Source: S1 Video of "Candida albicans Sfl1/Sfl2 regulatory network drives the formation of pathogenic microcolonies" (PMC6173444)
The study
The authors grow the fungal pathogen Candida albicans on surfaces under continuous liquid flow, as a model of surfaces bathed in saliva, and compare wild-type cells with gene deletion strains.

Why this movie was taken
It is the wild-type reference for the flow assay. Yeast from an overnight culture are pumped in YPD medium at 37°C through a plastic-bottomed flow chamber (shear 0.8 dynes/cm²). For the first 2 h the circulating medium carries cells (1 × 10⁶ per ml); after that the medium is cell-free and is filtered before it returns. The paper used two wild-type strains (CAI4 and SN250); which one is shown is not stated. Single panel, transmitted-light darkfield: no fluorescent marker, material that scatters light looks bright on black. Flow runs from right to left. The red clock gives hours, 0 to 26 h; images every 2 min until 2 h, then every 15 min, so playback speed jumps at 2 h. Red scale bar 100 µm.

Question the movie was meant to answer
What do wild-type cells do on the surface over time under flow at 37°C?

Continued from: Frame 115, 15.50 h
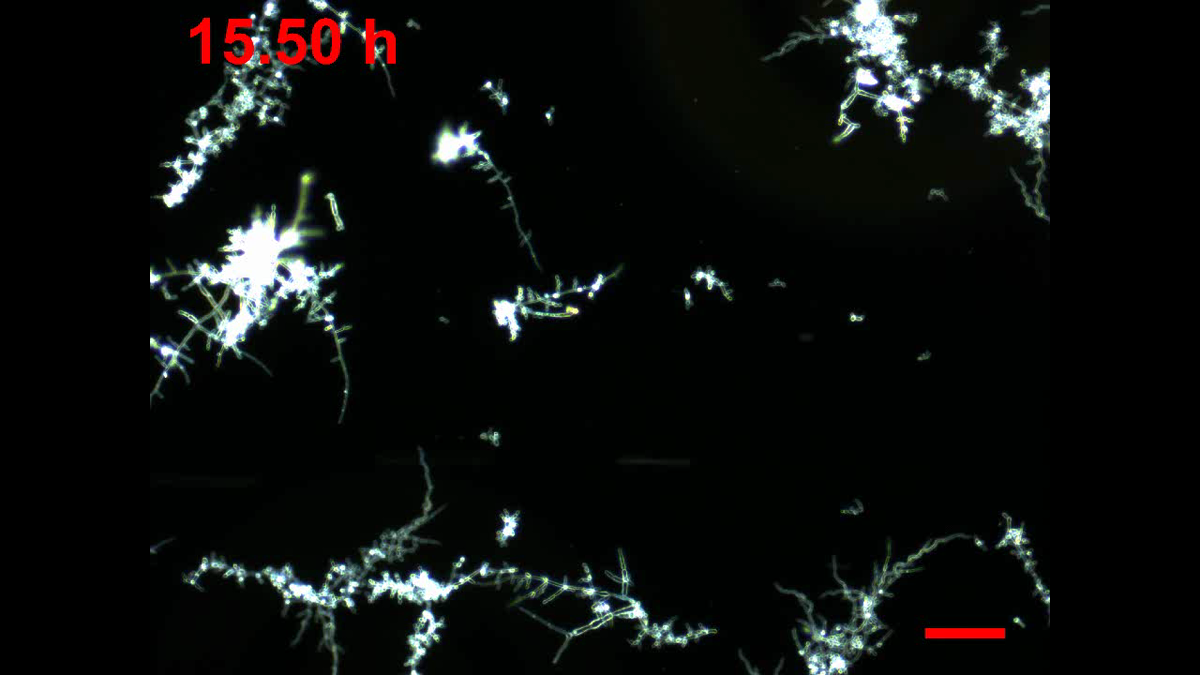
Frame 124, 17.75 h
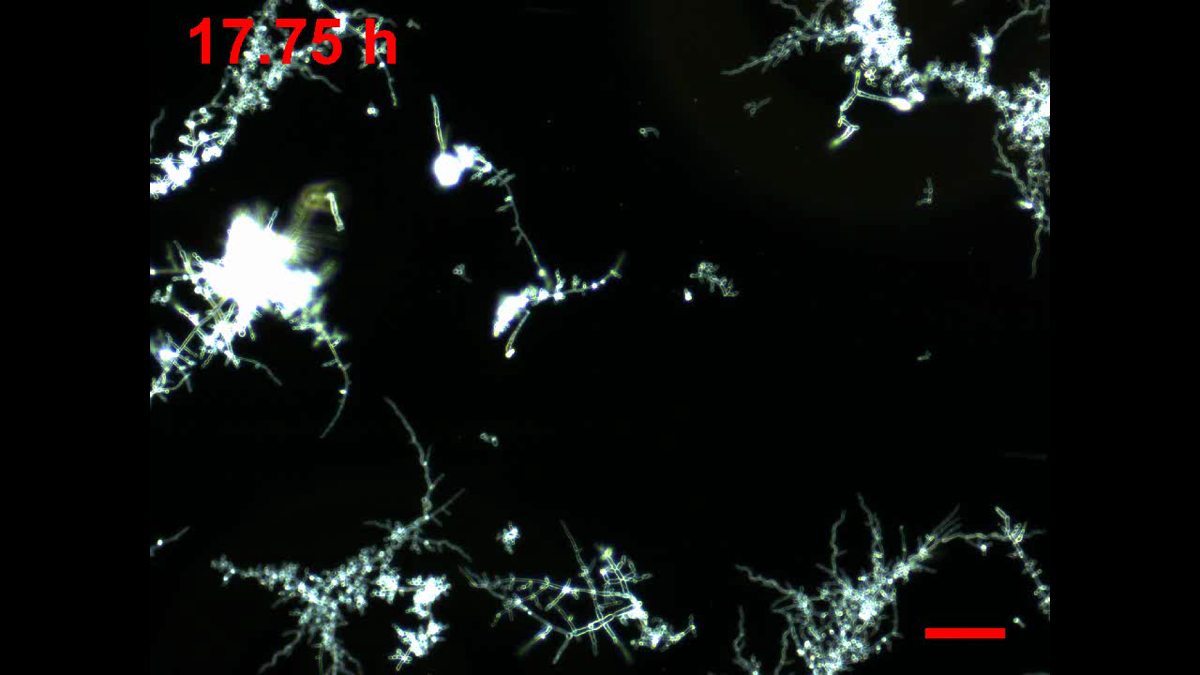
The large colonies keep growing by tip extension and branching, while flow tests every link between them. Several edge hyphae gain roughly 50–75 µm in 2.25 h, the longest at the top of the lower-left colony, whereas the left colony's lower hypha keeps its slower pace. Lateral branches also fill in the lower-right colony.

Bridges can fail: the lower-left network breaks in two by 15.75 h, so joining had not secured it. Both parts survive on their own anchors, and new hyphae almost close the gap. In the same 15 min the central clump's lower branch swings downstream on its fixed base, so a brief surge may have acted on both. The upper-central arched hypha reaches that clump by about 17.50 h.

The left colony thickens into a bulky core. Its projecting hypha sharpens, bends near its tip, then blurs by 17.50 h while nearby plastic-bound cells stay sharp. This supports a loosely tethered filament, probably lifting or waving in the current. Several short chains wash away; the few small newcomers are probably recaptured shed cells.

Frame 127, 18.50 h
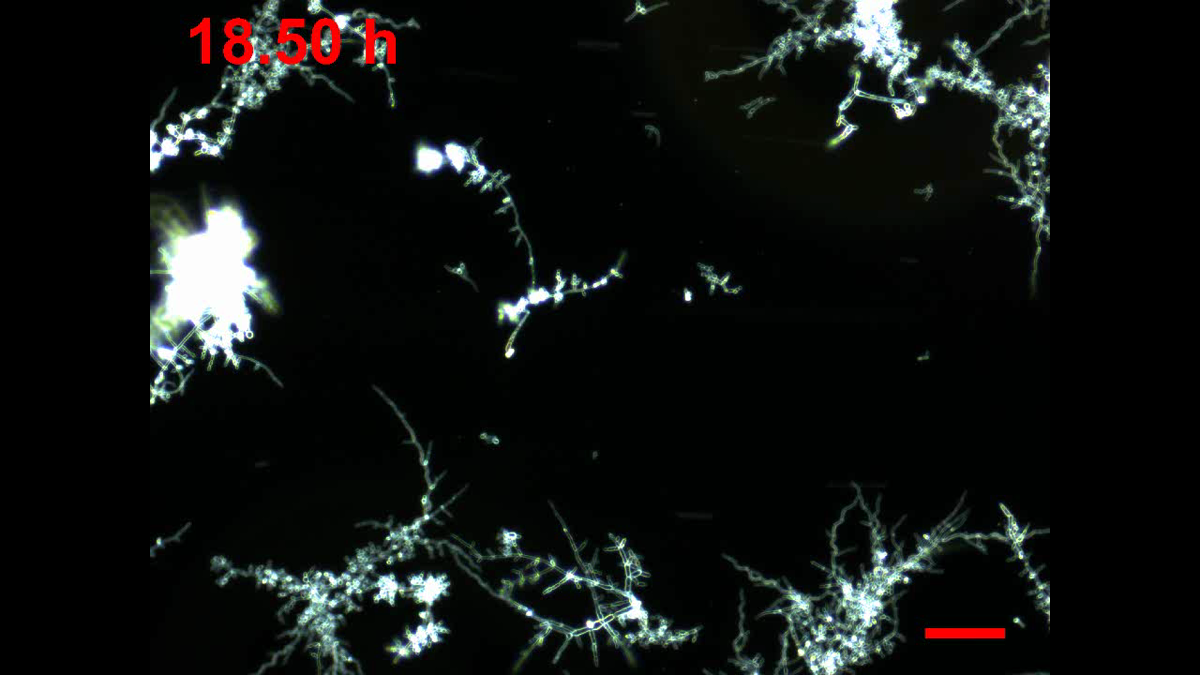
The colonies keep growing at their tips, but their bulkiest parts are now yielding to drag. Until 18.25 h the left colony's core holds; by 18.50 h it has shifted roughly 50 µm downstream, while several lower hyphae stay attached to the plastic. Its long lower hypha is gone from view, swept off or folded into the mass, so long-lived hyphae are not permanent anchors. Its lifted hypha is no longer upstream, and blurred filaments now trail downstream, so the core has probably rolled over on its remaining attachments.

Over the same 15 min, the upper-central ball also slides downstream and its upper hypha disappears, the upper-left colony loses or rearranges its downstream edge, and streaks of passing cells increase. A brief flow surge would explain these joint changes. The central clump had already shed its bulk by 18.00 h, so weak cohesion matters too.

Meanwhile several edge hyphae gain about 20–25 µm, and new growth appears to bridge the broken lower-left network again.

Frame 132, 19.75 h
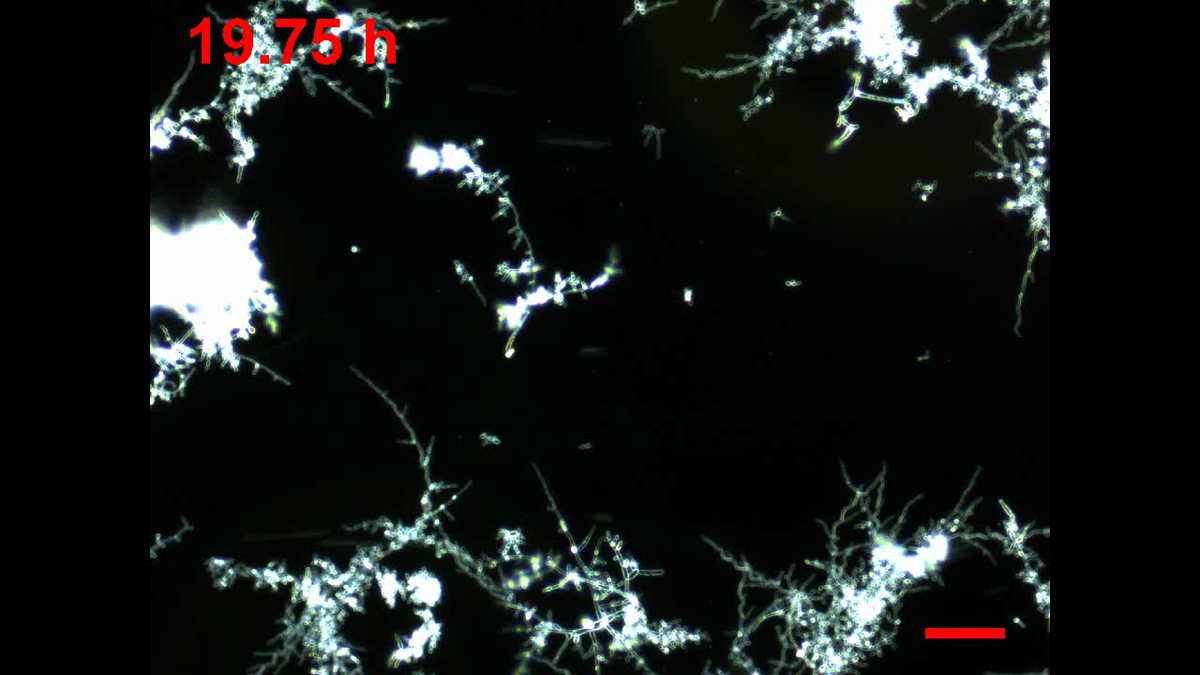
The colonies regain a hold after the upheaval and become traps for drifting cells while their tips keep growing. The left colony's core spreads downstream by 18.75 h, too fast for growth alone, so it is probably settling, folding or catching material. It then largely keeps its shape until 19.50 h and is reshaped again by 19.75 h, while the hyphae beneath stay anchored. The upper-central ball barely moves now, which fits a brief surge, though the left core's later shift also points to its own loose tethering.

Between 19.00 and 19.25 h the lower-right colony gains a dense clump on its upstream side, most likely an aggregate shed upstream and snagged by branches. Meanwhile the branched chain right of centre leaves, and a small group appears directly downstream beside the central clump, possibly the same cells. A few single cells or small groups also land.

Edge hyphae advance roughly 25–55 µm in 1.25 h, including one growing upstream, so drag does not set their direction alone.

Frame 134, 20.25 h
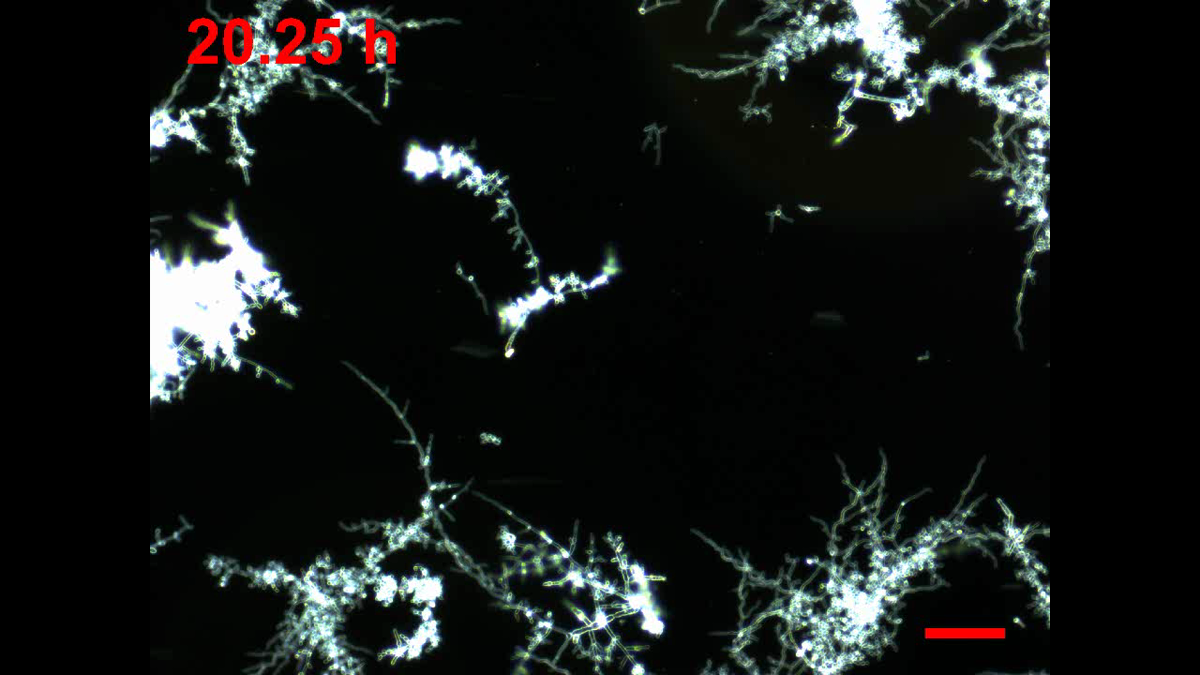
The colonies are shedding their loosely held bulk while the hyphae and branches anchored to the plastic endure and keep growing. By 20.00 h the left colony loses much of its domed core, baring out-of-focus filaments that probably project into the medium. The small group beside the central clump and several isolated cells or groups go too. So much loss within 15 min again suggests a brief surge in flow acting on weak cell-cell bonds. In the same interval the lower-right colony loses the clump it had carried since 19.25 h, uncovering intact branches, so that capture was temporary.

Between 20.00 and 20.25 h the lower-central hypha swings, its tip moving roughly 80 µm downstream about a held base to approach the lower-left network. That colony's upstream arm has also gone, probably folded into the brighter mass beside it. One small group lands upstream of the centre. Several edge hyphae still gain about 12–16 µm in 0.5 h, so detachment has not interrupted tip growth.

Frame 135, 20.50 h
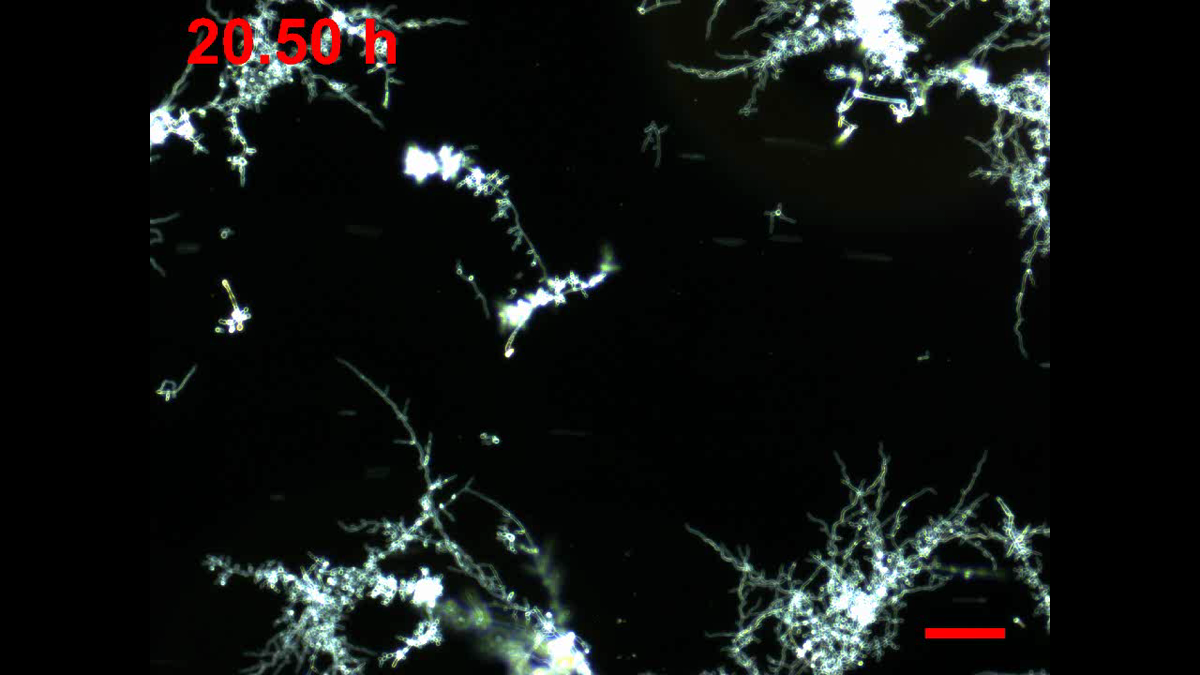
The left colony, one of the largest founders, has been torn off almost whole: within 15 min its core and most of its branches go, including the lower hypha still spread on the plastic at 20.25 h. A small tuft with a short chain, a looped hypha, a single cell and a few edge hyphae remain, either held by their own contacts or stranded in the detachment. The basal hyphae that held through the earlier rolling and shedding were therefore not a lasting anchor; those events probably marked a failing base. With the cells bound together, drag on the bulk would have pulled the basal hyphae away too.

The lower-left network's right-hand part also peels, packing into a mass downstream with blurred filaments trailing above the plastic. More passing streaks, many upstream of both losses, point to shedding elsewhere and perhaps another flow surge. Low-lying colonies at upper left and lower right largely hold, and several edge tips still gain roughly 7–11 µm, so growth itself continues.

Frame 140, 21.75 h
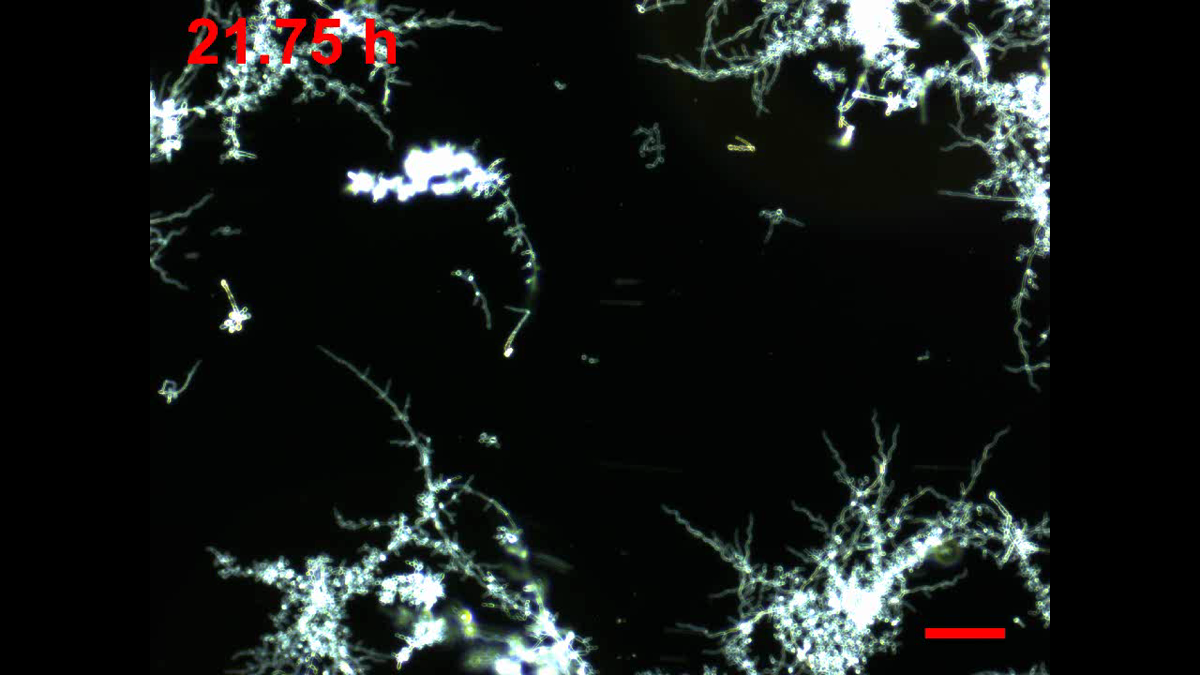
The central clump's grip fails in two steps, while low-lying hyphae endure and extend. By 21.50 h its dense body has slid some 15–20 µm downstream and pivoted, exposing a kinked filament beneath; by 21.75 h it is gone. The filament and the arched hypha that had reached the clump remain, so this mass, unlike the left colony, broke free of its neighbours, probably at weak cell-cell contacts. Over the same 15 min the upper-central ball gains a dense extension roughly 70 µm further downstream. This is far too fast for growth: the ball has unrolled or caught an aggregate, perhaps the lost clump. A large out-of-focus body, possibly a bubble, passes at 21.25 h and could have loosened things, but the final loss comes later.

Edge hyphae gain about 25–45 µm in 1.25 h, including some advancing upstream onto plastic the left colony vacated. A stranded single cell sprouts a filament about 30 µm long, but the looped hypha barely lengthens, so the bared surface is being recolonised mainly by growth from colony edges, with only a few tiny newcomers.

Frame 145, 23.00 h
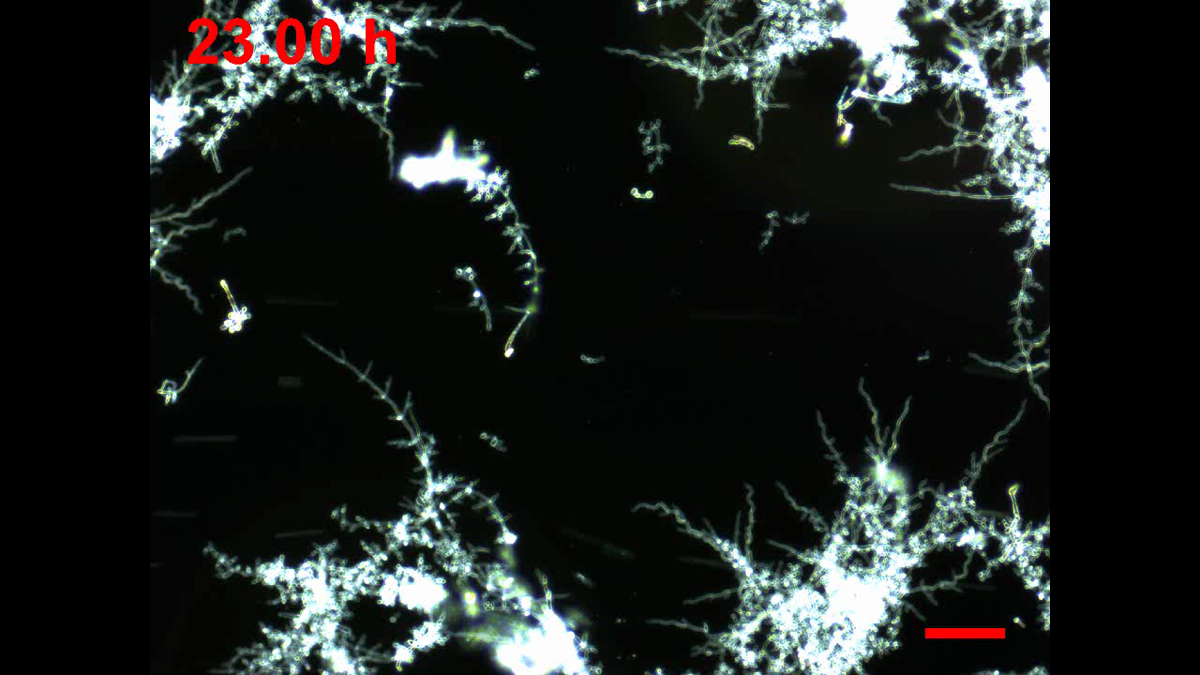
The surviving colonies are advancing onto bare plastic by tip growth and losing little, which suggests a quieter spell between detachments. Edge hyphae at upper left, right and lower right gain roughly 35–60 µm in 1.25 h, both with and against the flow, and the upper-left colony's downward hypha now almost touches the upper-central ball. The long hypha at lower left extends only about 25 µm, so growth rates still differ between tips.

The main loss is the ball's downstream extension: it holds until 22.50 h and is gone by 22.75 h, while the arched hypha stays, again fitting weak cell-cell bonds in the bulk. By then the lower-right colony carries an out-of-focus mass above its upper branches, probably a snagged aggregate. Other catches are brief, although one small chain lands mid-channel by 22.50 h and stays.

Several isolated groups barely lengthen, so recolonisation still comes mainly from colony margins.

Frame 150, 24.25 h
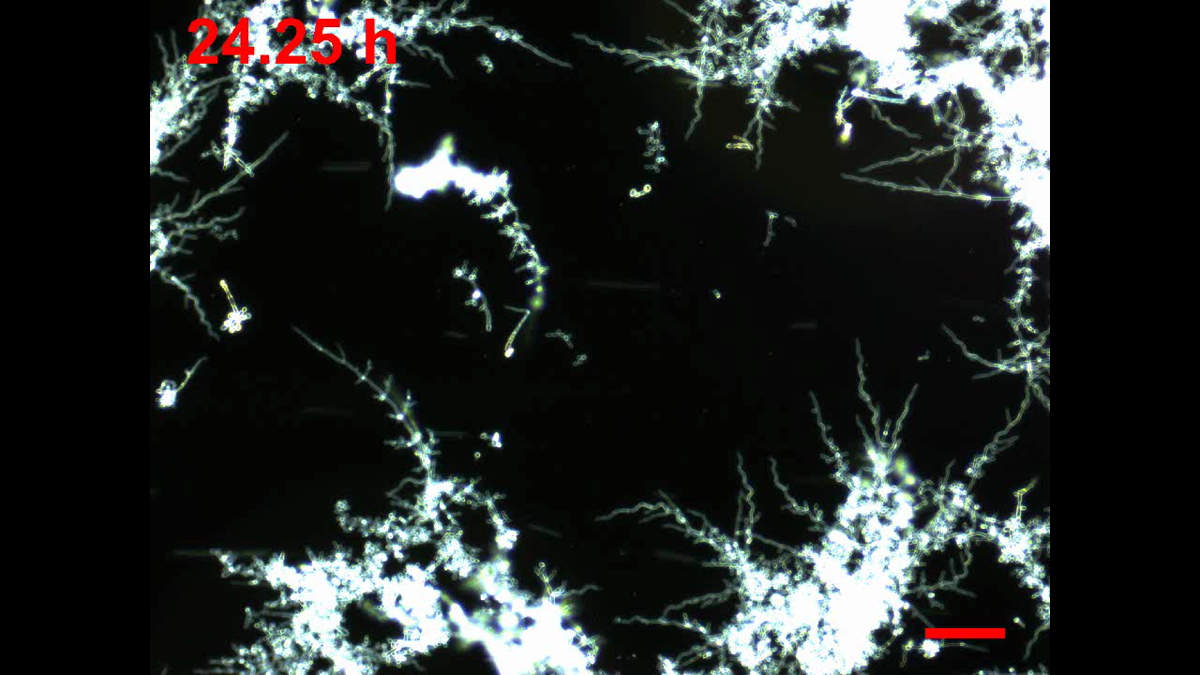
The colonies continue to gain ground by growing at their margins, while flow again removes loose bulk rather than the hyphae that spread on the plastic. Most edge hyphae gain roughly 35–65 µm in 1.25 h, with and against the flow, whereas the long lower-left hypha adds only about 20 µm while new filaments sprout near its base. Branches and lateral cells also thicken the colonies at upper and lower right, and hyphae at the right edge now appear to bridge them. The upper-left colony's downward hypha reaches the upper-central ball and continues past it.

Between 23.50 and 23.75 h the lower-left network loses or redistributes an out-of-focus mass, exposing branches that remain. Within the same 15 min, part of a small mid-channel group leaves, and the small central group is replaced or rearranged into a chain slightly downstream. A brief flow disturbance could explain this, but no large colony detaches. The lower-right colony's overlying mass shifts repeatedly, consistent with loose tethering.

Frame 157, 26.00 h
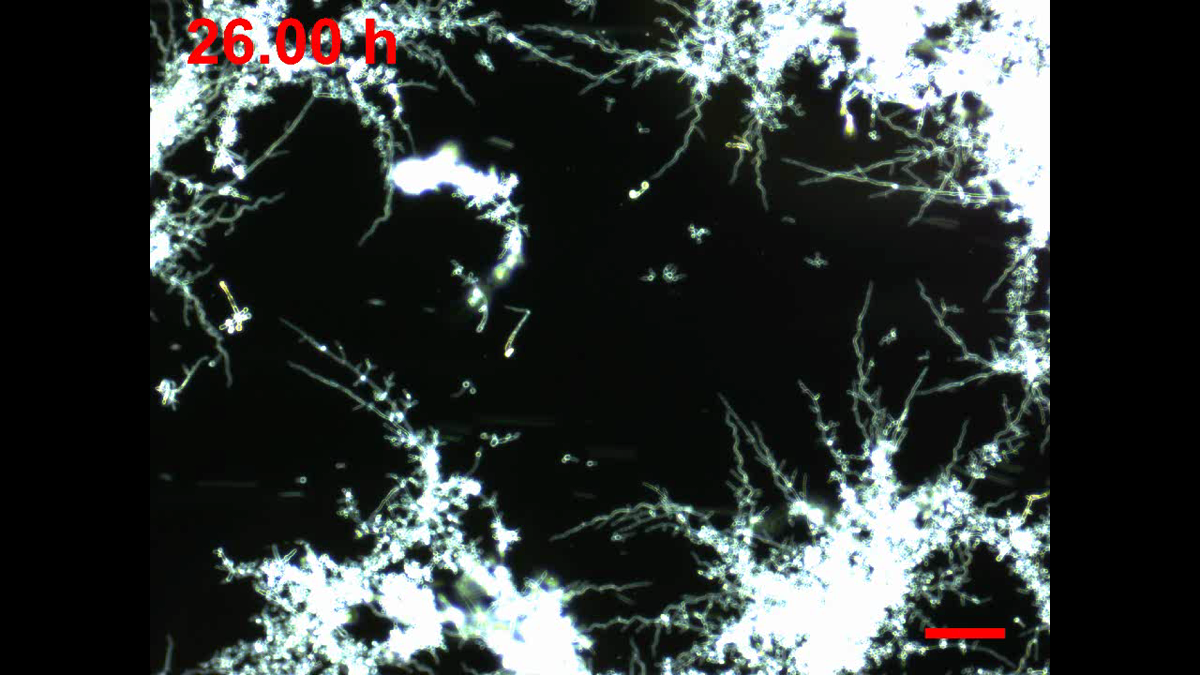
The colonies are starting to merge, because margin growth now outpaces loss and no large colony detaches in this final interval. Many edge hyphae gain roughly 60–80 µm in 1.75 h, with and against the flow. Hyphae from the two upper colonies now overlap, and the gap between the two lower colonies has nearly closed, while lateral cells and branches pack their interiors.

Tip rate varies even between neighbours. A filament settles beside the slow lower-left hypha between 24.50 and 24.75 h, too suddenly for growth, probably from just above the plastic. It then advances about 45 µm/h against roughly 10 µm/h for its neighbour, so shared nutrients or drag alone cannot set the rate.

The arched hypha's lower end swings downstream, and several small mid-channel groups leave. At 25.00 h a dense burst of drifting cells crosses, probably shed upstream, yet few small groups remain afterwards. Over 26 h, then, capture founded this population, detachment selected among founders, and hyphal growth built most of what survives.

